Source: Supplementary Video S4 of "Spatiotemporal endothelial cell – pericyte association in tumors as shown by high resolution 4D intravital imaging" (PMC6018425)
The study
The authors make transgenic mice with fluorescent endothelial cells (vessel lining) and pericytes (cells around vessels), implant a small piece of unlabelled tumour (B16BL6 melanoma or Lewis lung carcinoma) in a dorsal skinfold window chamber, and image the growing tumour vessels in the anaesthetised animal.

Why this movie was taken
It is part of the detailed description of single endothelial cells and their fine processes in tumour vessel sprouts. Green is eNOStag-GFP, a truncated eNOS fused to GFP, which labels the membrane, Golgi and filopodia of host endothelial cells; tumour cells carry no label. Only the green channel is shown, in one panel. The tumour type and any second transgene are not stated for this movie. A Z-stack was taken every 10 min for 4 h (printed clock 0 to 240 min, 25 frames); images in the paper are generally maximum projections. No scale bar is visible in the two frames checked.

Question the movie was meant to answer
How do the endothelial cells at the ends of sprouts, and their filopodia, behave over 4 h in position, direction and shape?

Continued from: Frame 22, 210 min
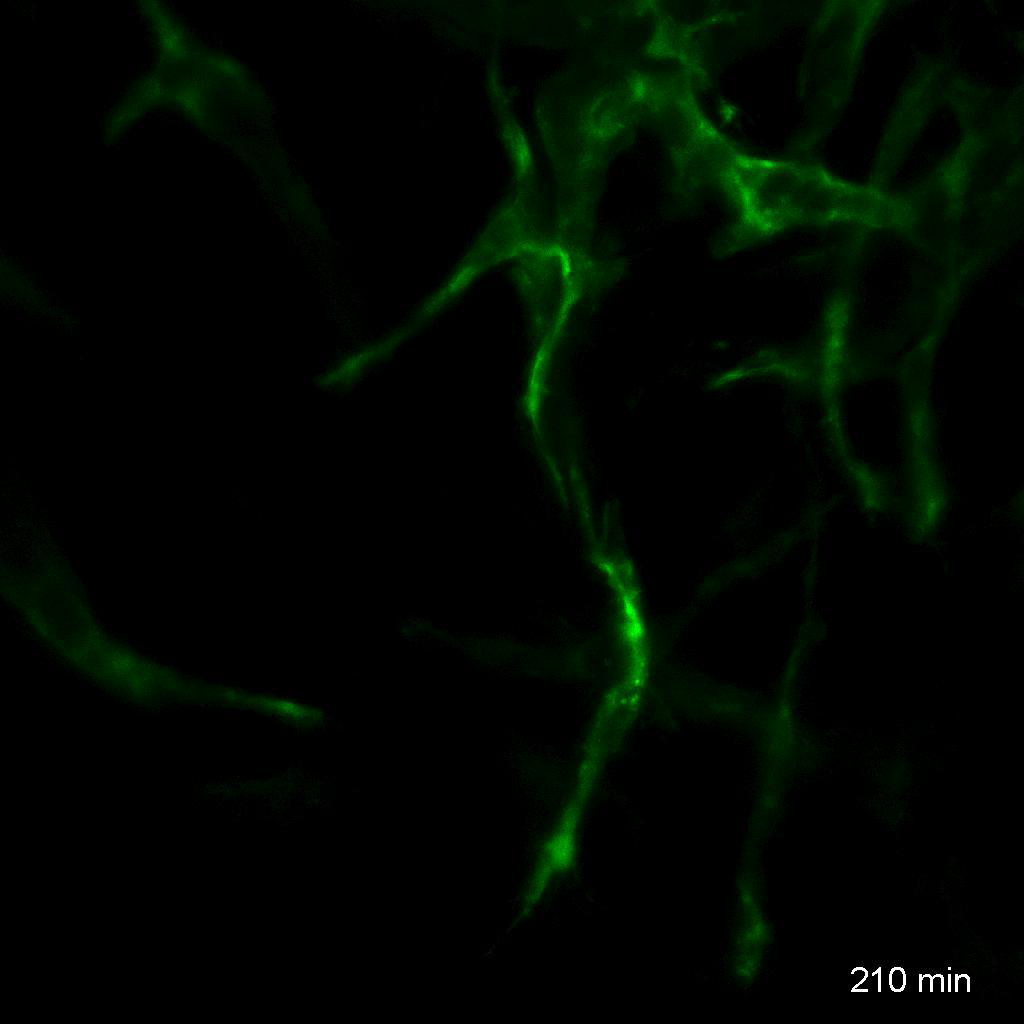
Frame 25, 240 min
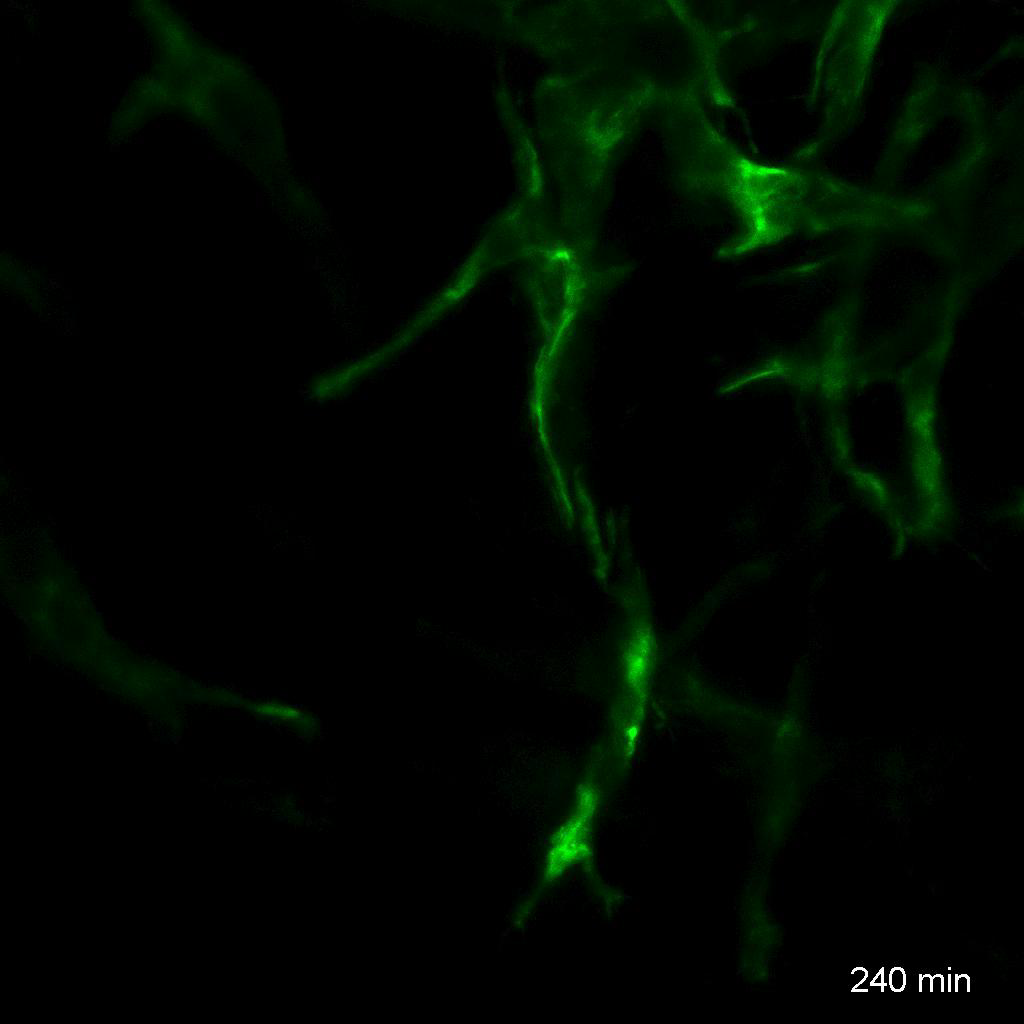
The bright tip cell reopens its choice of direction while its contents catch up with its front. Its single point gains a thin side process, the two become a clear fork, and the fork's base then fills into a dense knot, with the side prong ending in tiny branches. The tip makes no net advance, but the oval dark compartment, outlined by membrane and probably the nucleus, keeps moving forward into what had been the slender stalk; the brightest body membrane shifts forward with it and the rear thins. This fits the cell body being carried after its front, though no nuclear marker confirms it and focus could contribute.

The junction's curved process makes its strongest contact yet: it meets the short sprout through a mesh of fine processes, thickens into a closed loop, then slims and sends a hooked tip past the sprout's foot. With the bridge faintly visible again, the two sprouts nearly enclose a gap. This could be early anastomosis, but neither junctions nor perfusion are shown.

Over four hours the bright tip cell has advanced by about half its starting length, after two hours of probing with almost no gain. The side, outlying and dimmer sprouts advance less and the short sprout not at all. Filopodial activity alone is therefore a poor measure of sprout advance here.

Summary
Host endothelial cells extend sprouts into the unlabelled tumour by testing many directions and reinforcing few. eNOStag-GFP shows their membranes, Golgi and filopodia. Actin, adhesion and guidance cues probably drive the choices but are not labelled.

The brightest tip cell began with a forked front (0 min), became two-armed (60 min), then favoured a sideways arm (120 min). Between 120 and 180 min it absorbed that arm and extended a forward process, which filled into a dense front bristling with filopodia. From 180 to 240 min a dark oval, probably the nucleus, moved forward behind it, and the front forked again.

The outlying sprout first drew back slightly, then lengthened from about 40 to 210 min. The side sprout lengthened mainly after 120 min. The dimmer sprout gained ground from 90 to 150 min, then stalled. The short sprout kept changing its tip without advancing. Its bridge to the neighbouring junction dimmed and brightened without clearly breaking, and after 130 min a second contact formed between them, closest at 220–240 min. This could be early anastomosis, but perfusion is not shown.

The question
The movie answers partly. Shape and direction are answered well: filopodia fork, retract and regrow within tens of minutes, and the bright tip cell turns from sideways (120 min) to forward (150–180 min), then splits again (240 min).

Position is answered relative to the parent vessels, because the whole field drifts. Allowing for that, the bright tip ends about half its starting length ahead, mostly gained between 120 and 180 min, after two hours without net gain. The outlying, side and dimmer sprouts gain roughly a fifth to a quarter of that cell length each, and the short sprout essentially nothing. Projection, focus, uneven drift and the missing scale bar prevent reliable speeds, and the few sprouts limit generality.

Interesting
1. The bright tip cell advances in steps: a thin process extends, its end swells, its stalk fills, then the probable nucleus and body membrane move up (120–240 min). Its long probing phase and sudden advance resemble the non-directional and directional phases of zebrafish brain tip cells (PMC12702683). I am fairly sure of the sequence, not the mechanism; besides actomyosin, water inflow through aquaporins drives tip cells in zebrafish (PMC11841990). Nuclear, Golgi and actin reporters, with myosin or aquaporin inhibition, would test it.

2. The stalk process behind the bright cell advances by about a third of that cell's starting length and by 240 min interlocks with its rear. In aortic explants, a tip cell can turn back once a follower comes close (PMC6594931); here the leader does not turn back and no exchange is seen. I have good confidence in the lengthening and little in its meaning, since both could belong to one cell. Mosaic labelling and VE-cadherin imaging would tell.

3. The second contact seems to be built from both sides: the short sprout sharpens its tip and appears to send a flank process (130–140 min) before the junction's process reaches it. Mutual probing may help sprouts find a fusion partner, or the order may be chance; confidence is low because a dimmer process crosses there. Many such encounters, a junction marker and an injected dye for perfusion would test this.

